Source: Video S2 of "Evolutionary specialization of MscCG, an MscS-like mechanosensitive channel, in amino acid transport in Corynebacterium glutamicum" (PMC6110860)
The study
The authors prepare giant spheroplasts of the Gram-positive bacterium C. glutamicum (ATCC13869) so that its mechanosensitive channels can be recorded by patch clamp in their native membrane. Cells are treated with ethambutol and lysozyme to weaken or digest the thick cell wall, then enlarged for several days in ethambutol and ampicillin at high salt.

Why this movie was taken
Under phase contrast the enlarged cells have either a black or a white appearance. This movie shows patching of a white one; a companion movie shows a black one. A glass patch pipette is brought to a spheroplast and suction is applied through it to try to form a seal. Single greyscale transmitted-light view, no fluorescent marker. The pipette comes from the right. The strain (wild type or MscCG knockout) and frame interval are not stated for this movie, and no clock is printed; many frames are duplicates. Scale bar 5 µm.

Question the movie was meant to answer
How do a white giant spheroplast and its membrane behave when a patch pipette is applied with suction?

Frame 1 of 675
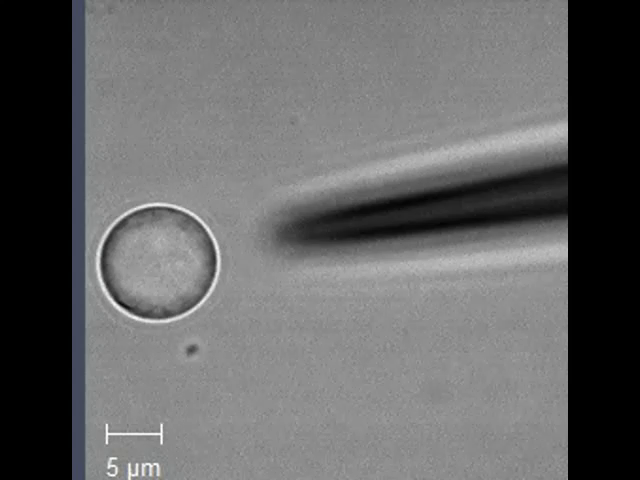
The cell is a giant spheroplast of C. glutamicum, a bacterium that normally grows as a rod a micron or two long. Its plasma membrane is normally braced against turgor by peptidoglycan, arabinogalactan and a mycolic-acid outer layer. Ethambutol blocks arabinan synthesis, lysozyme cuts peptidoglycan and ampicillin blocks its cross-linking, so the cell can enlarge without dividing while high salt limits osmotic bursting. In the membrane, channels such as MscCG and MscL open when tension rises, releasing solutes during hypoosmotic shock; MscCG also exports glutamate. Suction through a pipette should pull membrane into the tip and stretch it, provided the lipid surface is exposed enough to seal to glass.

The spheroplast is at rest and untouched: the pipette tip is still about 5 µm away and out of focus, so at a different height. The cell is about 10 µm across inside its bright rim and almost perfectly round, as expected when pressure or surface tension acts on an envelope that no longer imposes a rod shape. Its pale interior, close to the medium in brightness, suggests dilute contents, probably a large fluid-filled space of the kind seen in some other enlarged bacterial protoplasts [PMC7264237], with denser material in the darker patches lining the edge. Whether wall remnants still cover the membrane cannot be seen; its response to suction may tell.

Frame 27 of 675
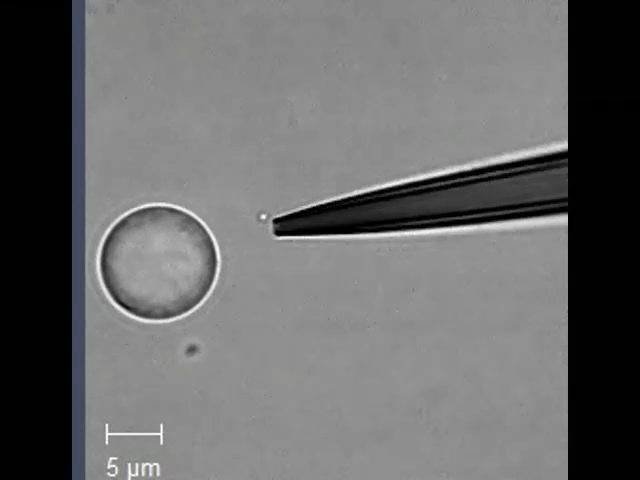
The spheroplast stays at rest, keeping its diameter, round outline and position while the pipette is lowered beside it. Its tip is now sharp in the same focal plane as the cell's rim but still about 5 µm away, so nothing has yet loaded the membrane. The cell does not drift as the glass moves through the fluid, so it is probably held on the chamber floor, which would help it resist being pushed aside on contact.

The tip is about 1.5 µm across on the outside, with a narrower opening, so suction will act on only a small part of this 10 µm cell. Tension in a curved patch scales with pressure times radius (Laplace's law), so a patch this small needs much more suction to reach a given tension than a broad area of membrane would. Whether any membrane can enter depends on how freely it yields at the surface, which remains untested.

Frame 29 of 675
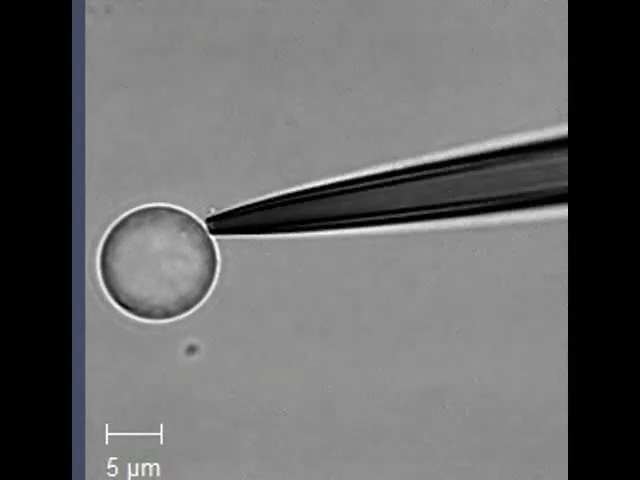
The spheroplast now meets the glass. The pipette tip has crossed the gap and sits at the cell's rim on the upper side facing it, where the bright edge is interrupted and perhaps slightly flattened over about the width of the tip. Elsewhere the cell keeps its diameter and round outline, and it is not pushed aside. This fits an envelope under enough tension or stiffness to confine the deformation to the contact, and it supports the earlier idea that the cell is held on the chamber floor, although the touch may simply be very light.

Contact is not yet a seal. In patch clamping generally, a tight seal needs lipid bilayer drawn closely against clean glass, and leftover arabinogalactan, peptidoglycan or mycolic-acid layer would probably hold it away. No membrane can be made out inside the dark tip, and whether suction is already on cannot be told, so channel-gating tension cannot be inferred.

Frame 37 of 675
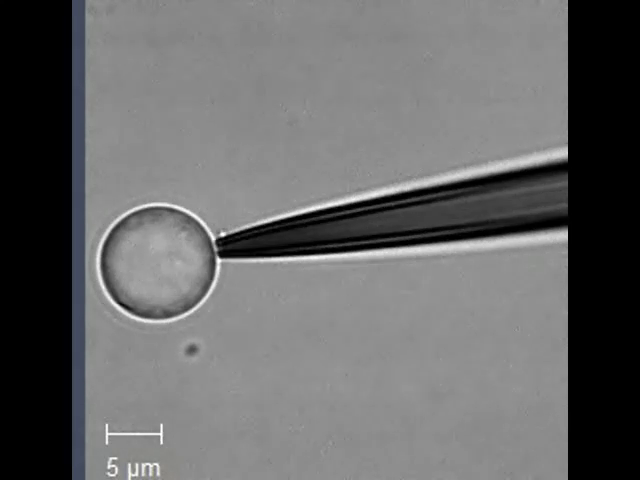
The spheroplast lets go of the glass cleanly, then meets it again at a new site, so the first touch made no lasting attachment. The pipette backs off by roughly half a micron, slides around the cell and returns to the rim nearer its midline. When the tip lifted, no membrane strand could be seen following it. The rim at the old site is smooth and round again, and the cell was neither dragged nor rotated noticeably. Any flattening there was therefore either elastic and quickly reversed, or only the dark tip overlapping the bright rim.

The weak adhesion could mean that residual wall polymers or mycolic-acid layer keep lipid from the glass, or simply that contact was light and brief with little suction. The tip now meets the envelope more squarely, so suction would pull more evenly across its opening. The cell still holds its diameter and pale interior, with no visible membrane drawn in, so no seal or strong stretch is evident.

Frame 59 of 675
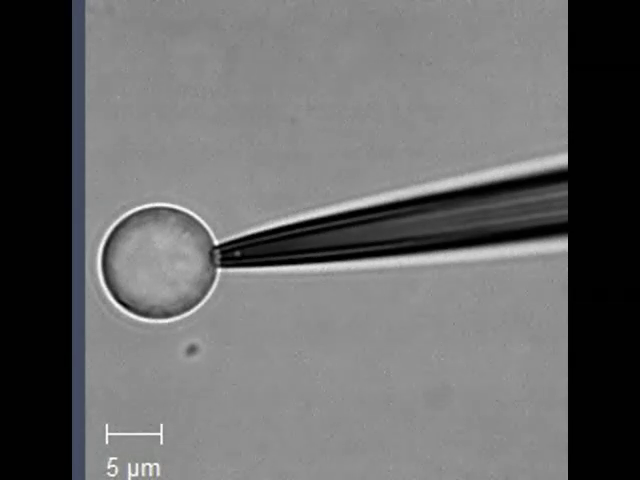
The spheroplast now stays in contact with the pipette close to its midline, and its envelope still resists being drawn in. The tip slides slightly along the rim early in the interval, then holds still. It overlaps the rim slightly, and a faint pale band at its mouth could be the cell edge lying against or just inside the opening. The cell otherwise keeps its diameter, round outline and pale contents, so any deformation is confined to the contact.

As contact is made, the speck beside the tip disappears and a small bright dot appears about 2.5 µm inside. It may be that speck, drawn in by a brief inflow, or a shed envelope fragment. It then drifts back more than half a micron toward the mouth and stops. Sustained suction would carry a free particle, or the front of a membrane tongue, deeper instead. A faint pale strand links it to the mouth at first, so a thin thread of envelope cannot be excluded, but no broad tongue is visible. The cell may now plug the opening so that little fluid flows. Suction and a tight seal remain unproven.

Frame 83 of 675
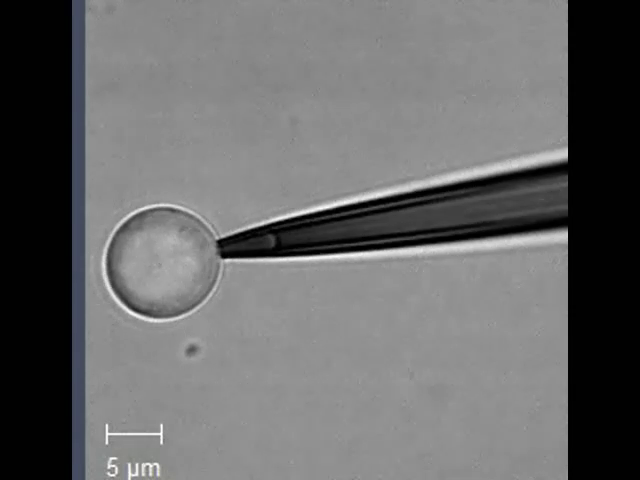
The spheroplast now yields to suction: its envelope is being drawn into the pipette as a tongue. A curved front spanning the lumen appears suddenly well inside the tip, then creeps on to about 5 µm from the mouth, convex away from the cell. Suction is therefore almost certainly on, and the "resisting" envelope of my last note was probably only its first stage, with the pale band at the mouth the start of this tongue.

The quick jump followed by slow advance suggests an initial barrier giving way, perhaps wall remnants or poor contact, after which membrane slides along the glass against friction. The cell body stays round and near its original diameter because such a narrow tongue holds only about 1% of its volume. Its area, though, is roughly 6% of the cell's, more than the 2–4% strain at which isolated lipid bilayers tend to rupture [PMC8564416], so folds or spare membrane probably contribute. A gigaseal or open channels cannot be judged without electrical recording.

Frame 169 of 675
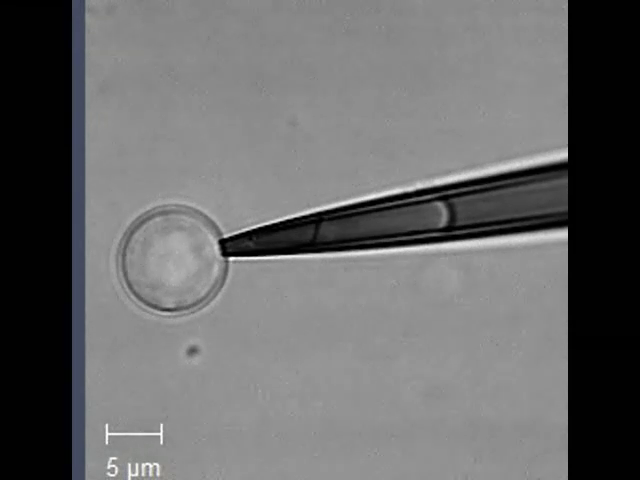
The spheroplast now feeds much more envelope and fluid into the pipette, then appears to lose this piece by pinching. The tongue front surges from about 5 to 16 µm inside while the body falls from about 10 to 9.3 µm across and is pulled closer to the mouth; it stays round, so tension still spreads over it. Once the front slows, reaching about 21 µm, the body hardly shrinks further. Its bright rim gives way to a thin dark one; a focus shift could explain this, but so could loss of dense contents.

As the surge ends, a granular, oblique streak forms along the upper wall about 3 µm inside and becomes a boundary across the lumen, which moves to about 9 µm. The stretch ahead of it shortens slightly as the lumen widens, as a closed piece would. The boundary is therefore probably the rear of a pinched-off first piece, with fluid or a stalled stub of envelope behind it, though a thin tether cannot be excluded.

The tongue's area is about a quarter to a third of the original cell's, well above what the shrinkage frees and far beyond bilayer stretch, so folds or internal membrane must supply some of it. Seal and channel opening remain untested.

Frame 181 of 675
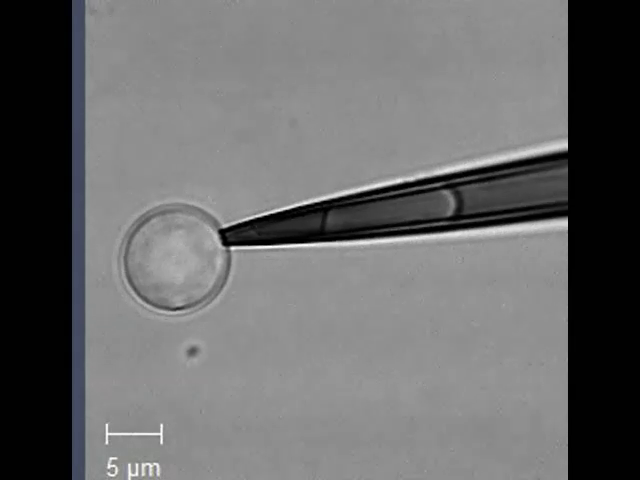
The spheroplast has almost stopped feeding envelope into the pipette. Both ends of the first piece creep about half a micron deeper together, its rear to just over 9 µm and its front to about 21 µm, while the body holds at about 9.2 µm across. Draining and advance have slowed together, as expected if suction is now nearly balanced by membrane tension and friction on the glass, or if suction has been eased. A tongue still fed by the cell would lengthen instead, so the steady length supports a closed piece.

As the pipette moves sideways by about 1 µm, both boundaries travel with it, but the cell shifts only about a quarter as far and its contact point slides along the rim. The aspirated material is therefore held by the glass more firmly than the cell body is held to the tip. That also favours separation, but a fluid membrane could let a continuous neck slide along a cell anchored to the floor. The round outline shows no strong local pull.

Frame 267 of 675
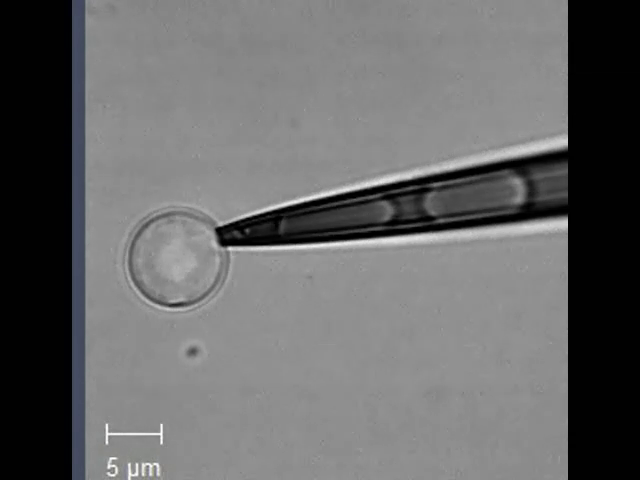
The spheroplast is being divided by suction into separate closed pieces, yet its body survives round and shrinks from about 9.2 to 8.7 µm. The first aspirated piece now has rounded membrane caps at both ends and travels from about 21 to 28 µm inside, so it is almost certainly a detached vesicle.

A second tongue rises about 3 µm inside the mouth and advances behind it, its convex front reaching about 16 µm; the material between was therefore not part of a continuous tongue. As this surge ends, a streak along the upper wall again becomes a boundary, now about 5 to 6 µm inside, suggesting that this piece has also pinched off at much the same place. Probably the narrow neck closes and reseals each time, as fluid lipid membrane can, without lysing the cell. The second piece moves faster, as expected for fluid flowing through a narrower lumen.

The second tongue carries roughly twice the area its surge takes from the round body, so spare membrane, perhaps folds or internal membrane, still seems to be recruited. Such easy flow suggests little rigid wall at this site; a stable patch is not evident.

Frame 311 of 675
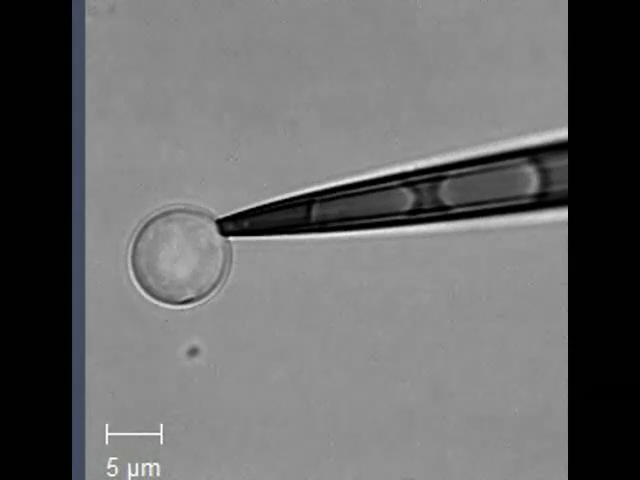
The second aspirated piece now behaves as a separate membrane compartment: the boundary I tentatively read as its pinched-off rear moves with it, from about 5.5 to 8.5 µm inside the pipette. Its front advances only about 2 µm, so the piece shortens, as a closed vesicle should when it moves into a wider lumen. The first vesicle moves about 1 µm, and all this motion gradually slows, probably as suction is balanced or eased.

The space opening behind the second piece is darker than an aspirated tongue and close to the lumen before any envelope entered, so it is probably bath fluid leaking past the contact rather than a third tongue. The bright granules left near the mouth keep their place as the fluid passes. The body stays round at about 8.7 µm, which agrees, although a short tongue would shrink it too little to detect.

The dense patch on the lower rim swings slightly as the pipette moves sideways, suggesting the body is rolling and still adheres to the tip. The likely leak argues against a tight seal.

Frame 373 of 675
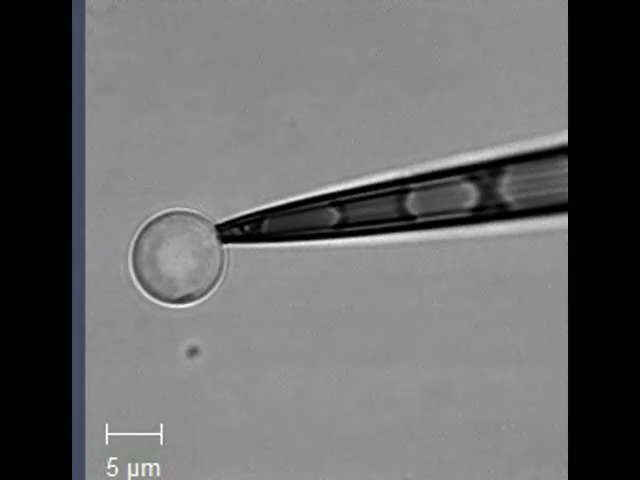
The spheroplast now yields a third length of envelope, and the body shrinks from about 8.7 to 8.4 µm while staying round. At first only the detached vesicles creep deeper while the body keeps its size. Then both surge, and a convex tongue front appears behind them, reaching about 11 µm inside. By the end this piece has a curved rear about 4 µm from the mouth, so it too has probably pinched off. The jump suggests stronger suction or an obstruction at the mouth giving way.

The second vesicle shortens from about 9 to 6.5 µm as it enters wider glass, and its flat rear rounds into a cap. The new tongue advances through the dark space behind it, leaving a gap of several micrometres, which confirms that fluid rather than envelope filled that space. Bath fluid therefore probably leaked past the contact, arguing against a tight seal then. The small bright granules at the mouth may be envelope fragments left at the neck. Repeated pinching without collapse of the body implies that its membrane reseals each time.

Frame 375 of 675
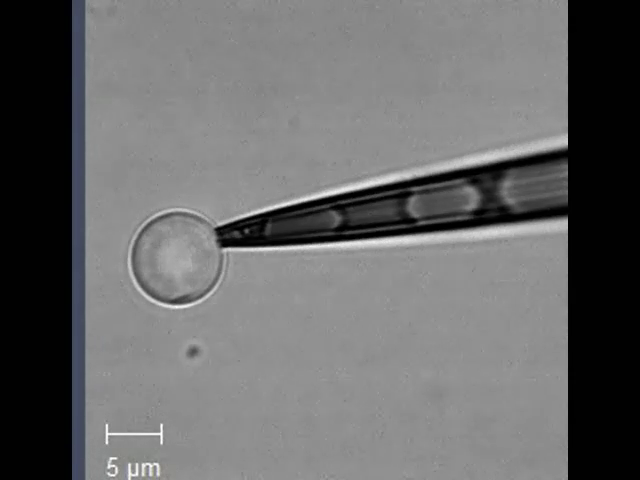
The spheroplast hardly changes over this brief interval: its body stays round at about 8.5 µm and does not visibly move. The pipette shifts sideways by roughly 0.4 µm and its mouth slides along the rim without dragging the cell or distorting its outline. This again suggests that the body is held more firmly by the chamber floor than by the glass, with a contact that can slip, although a fluid membrane neck could also slide this way.

The third aspirated piece creeps perhaps 0.3 µm deeper with its front and rear moving together, and its rear boundary looks a little sharper. That modestly supports its having pinched off, since a tongue still joined to the cell would lengthen as its front advanced. The two older vesicles keep their lengths and rounded caps, so their membranes remain closed. The earlier surge has therefore nearly stopped, and no new membrane is clearly entering the mouth.

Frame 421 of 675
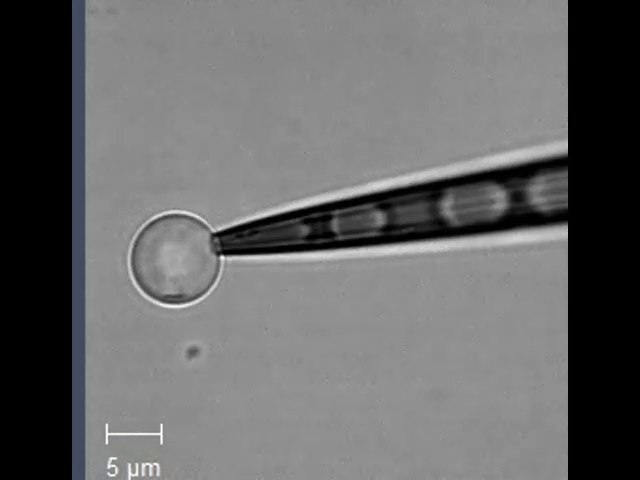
The spheroplast now yields a fourth length of envelope while its body stays round. A convex front emerges from the granular material near the mouth, moves slowly at first and then faster, and ends about 8.5 µm inside. No rear boundary is visible, so this tongue is probably still joined to the cell.

The third piece is now clearly a closed vesicle: its rear moves from about 4.5 to 10.5 µm, followed by a fluid gap, and it shortens from nearly 7 to about 5 µm as the lumen widens. The older vesicles also move deeper.

The body shrinks only slightly, to about 8.2 µm. That roughly fits the volume drawn in but is too little to supply the tongue's area, so spare membrane again seems to contribute, although lumen width is uncertain. The dense rim patch swings in the direction expected if the sliding tip rolls the body, supporting some adhesion. Repeated flow and release still argue against a stable patch.

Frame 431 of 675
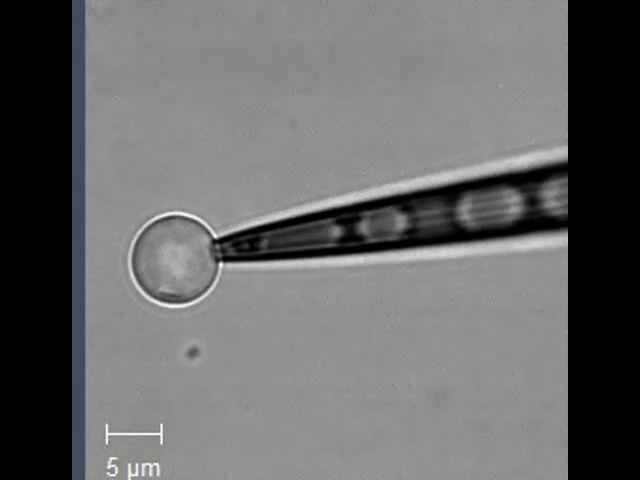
The spheroplast's fourth tongue now appears to pinch off as another closed vesicle. Its front advances from about 8.5 to just over 11 µm inside the pipette and slows late, while a rear boundary appears about 4 µm from the mouth and then moves on with the front. The granular, beaded material left between this boundary and the mouth is probably a collapsed neck or small membrane fragments, so a thin tether to the body cannot be excluded.

The third vesicle shortens slightly to about 4.5 µm as it enters wider glass, and the older ones travel on intact, so their membranes remain sealed.

The body stays round at just over 8 µm. The dense patch on its rim swings and tilts in the direction expected if the sideways-moving pipette rolls it, so some adhesion at the contact persists. Repeated budding without lysis suggests a fluid, resealing membrane with little load-bearing wall here, but again no stable patch.

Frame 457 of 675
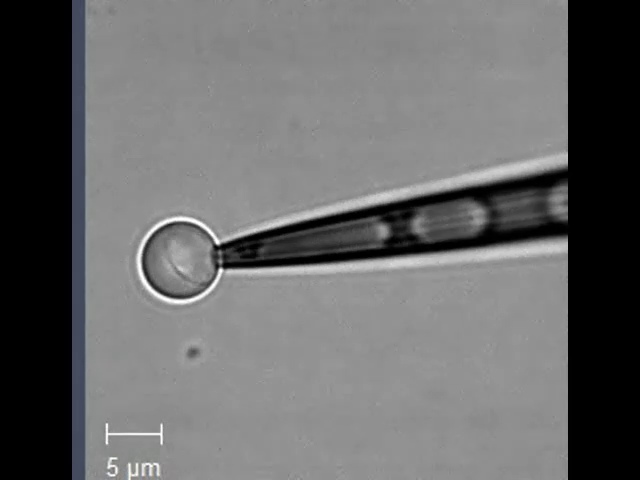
The aspirated pieces now join together while the spheroplast loses more envelope. First the third and fourth pieces lose their facing caps and become one body with a narrow waist; shortly afterwards the first and second also become continuous. Either bare bilayers touched and fused, or a thin neck between incompletely separated pieces reopened. No neck could be resolved between the caps beforehand, and a waist would follow either route, so the two cannot be told apart. Either way, the membrane behaves as a fluid with little covering wall. The third-fourth piece then moves deeper and rounds into a capsule about 7 µm long.

A fifth tongue surges behind it to about 15 µm, with a possible rear boundary about 4 µm inside. The body shrinks from just over 8 to about 7.1 µm, its far side retreating while its near side stays at the mouth, as when envelope is drained through a fixed contact. During this surge the dense rim material leaves the rim and appears as a curved line across the body, reaching toward the contact side. The pipette had hardly shifted sideways when this began, so rolling is a weak explanation; the material was more probably folded by the sudden shrinkage or carried with envelope flowing toward the tip.

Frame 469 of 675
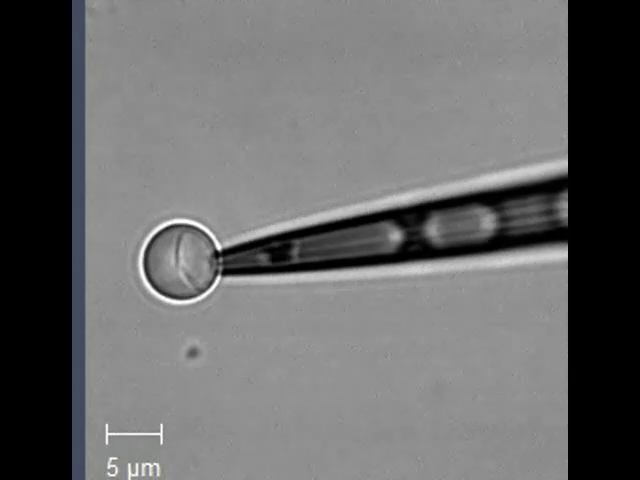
The spheroplast's fifth tongue has now probably pinched off as a closed vesicle, and a short sixth tongue seems to follow it. The fifth piece's rear moves steadily from about 4 to 7 µm inside the pipette while its front advances only about 1 µm. It therefore shortens to about 9.5 µm, as trapped contents should on entering wider glass. Dark, beaded material moves along behind it, probably a collapsed neck or membrane fragments, so a thin tether remains possible. Between this material and the mouth lies a smooth pale segment about 4 µm long with a bright leading end, probably new membrane still joined to the cell, although leaked bath fluid could look similar.

The body shrinks only slightly, to about 7 µm, and stays round. Its curved line swings quickly to run almost across the whole cell and gains a kink near its lower end, while the pipette slides sideways by about 0.7 µm. Rolling by so small a slide would turn this body by only some 10°, so most of the change probably comes from a fold or wall remnant rearranging on the shrunken surface, perhaps with some out-of-plane turning. The capsule ahead keeps its shape and shows no further fusion.

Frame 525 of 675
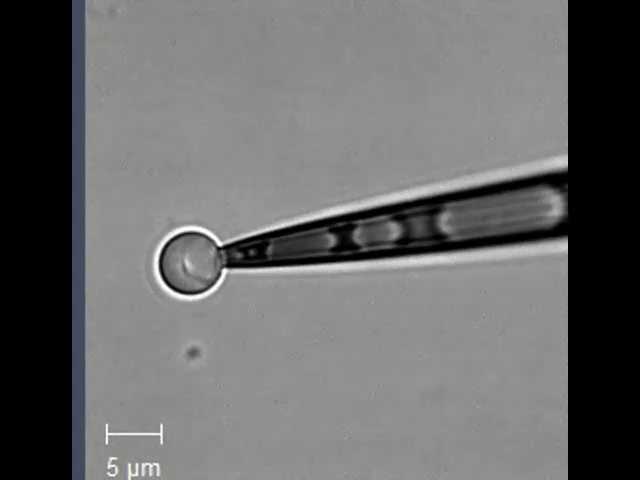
The spheroplast is being consumed by repeated budding: it loses a sixth and then a seventh length of envelope while its body shrinks from about 7 to just under 6 µm, still round. Each tongue lengthens from the mouth, then gains a rear boundary about 4 to 4.5 µm inside, leaving granular, beaded material that is probably collapsed neck. The body thus keeps resealing with roughly 40% less volume than at the start of this interval.

Ahead, the fifth piece and the third-fourth capsule, still capped and separate at first, abruptly become one body about 15 µm long. Its waist relaxes more slowly, giving a smooth capsule about 11 µm long, as fluid membrane under tension should. As before, either bilayer fusion or a reopened thin neck would give this sequence. The gap behind the capsule widens as the waist fills out, probably because trapped bath fluid is squeezed backward. A stable patch remains unproven.

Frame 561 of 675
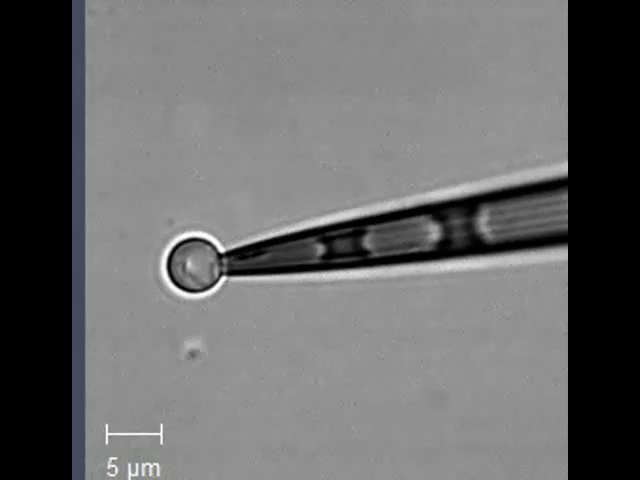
The spheroplast feeds an eighth length of envelope into the pipette, slowly and then in a late surge. A pale front advances behind the beaded material to about 4 µm, then runs to about 9 µm. The body shrinks from just under 6 to about 5 µm, mostly during this surge, losing about a third of its remaining volume yet staying round. Its far side retreats while its near side stays at the mouth, as before. No clear rear boundary is visible, so this tongue is probably still joined to the cell, although a dark oblique streak near the mouth could be neck material or an early constriction.

As the surge begins, the sixth and seventh pieces lose their facing caps and become one waisted body about 9.5 µm long. It rounds into a capsule just under 7 µm long as the waist fills and the lumen widens. This fourth merger fits fluid membranes with little separating wall, pressed together by flow, though a reopened thin neck remains possible. The flow still argues against a stable patch.

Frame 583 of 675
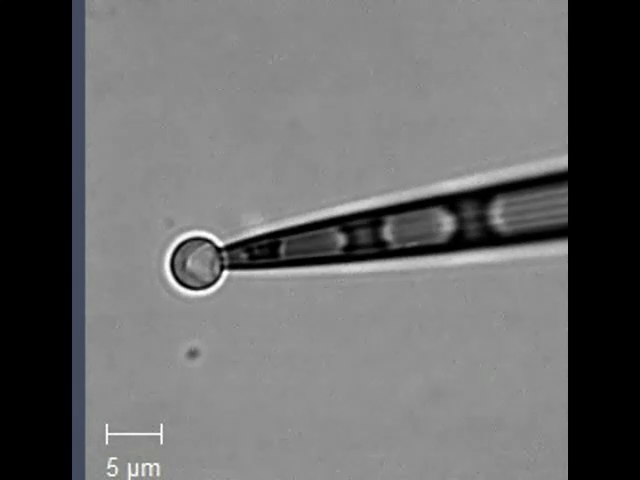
The spheroplast's eighth tongue probably pinches off as another closed vesicle, resolving last note's uncertainty about its rear. A rear boundary becomes distinct about 3 to 4 µm inside early on, while the front runs from about 9 to just over 10 µm. Both ends then creep deeper, and the piece shortens to about 5.5 µm as the lumen widens. The oblique streak near the mouth gives way to dark beads, so it may have been the constricting neck. The beads could still hide a thin tether.

The body stays round and shrinks little, to about 4.9 µm, so its envelope has again survived apparent separation. A short pale segment by the mouth may be a ninth tongue starting.

The merged capsules keep their caps and do not fuse further. As the pipette slides sideways by about 0.5 µm, the line across the body becomes more angular, which fits rolling or a crumpled wall remnant. Tight sealing remains undemonstrated.

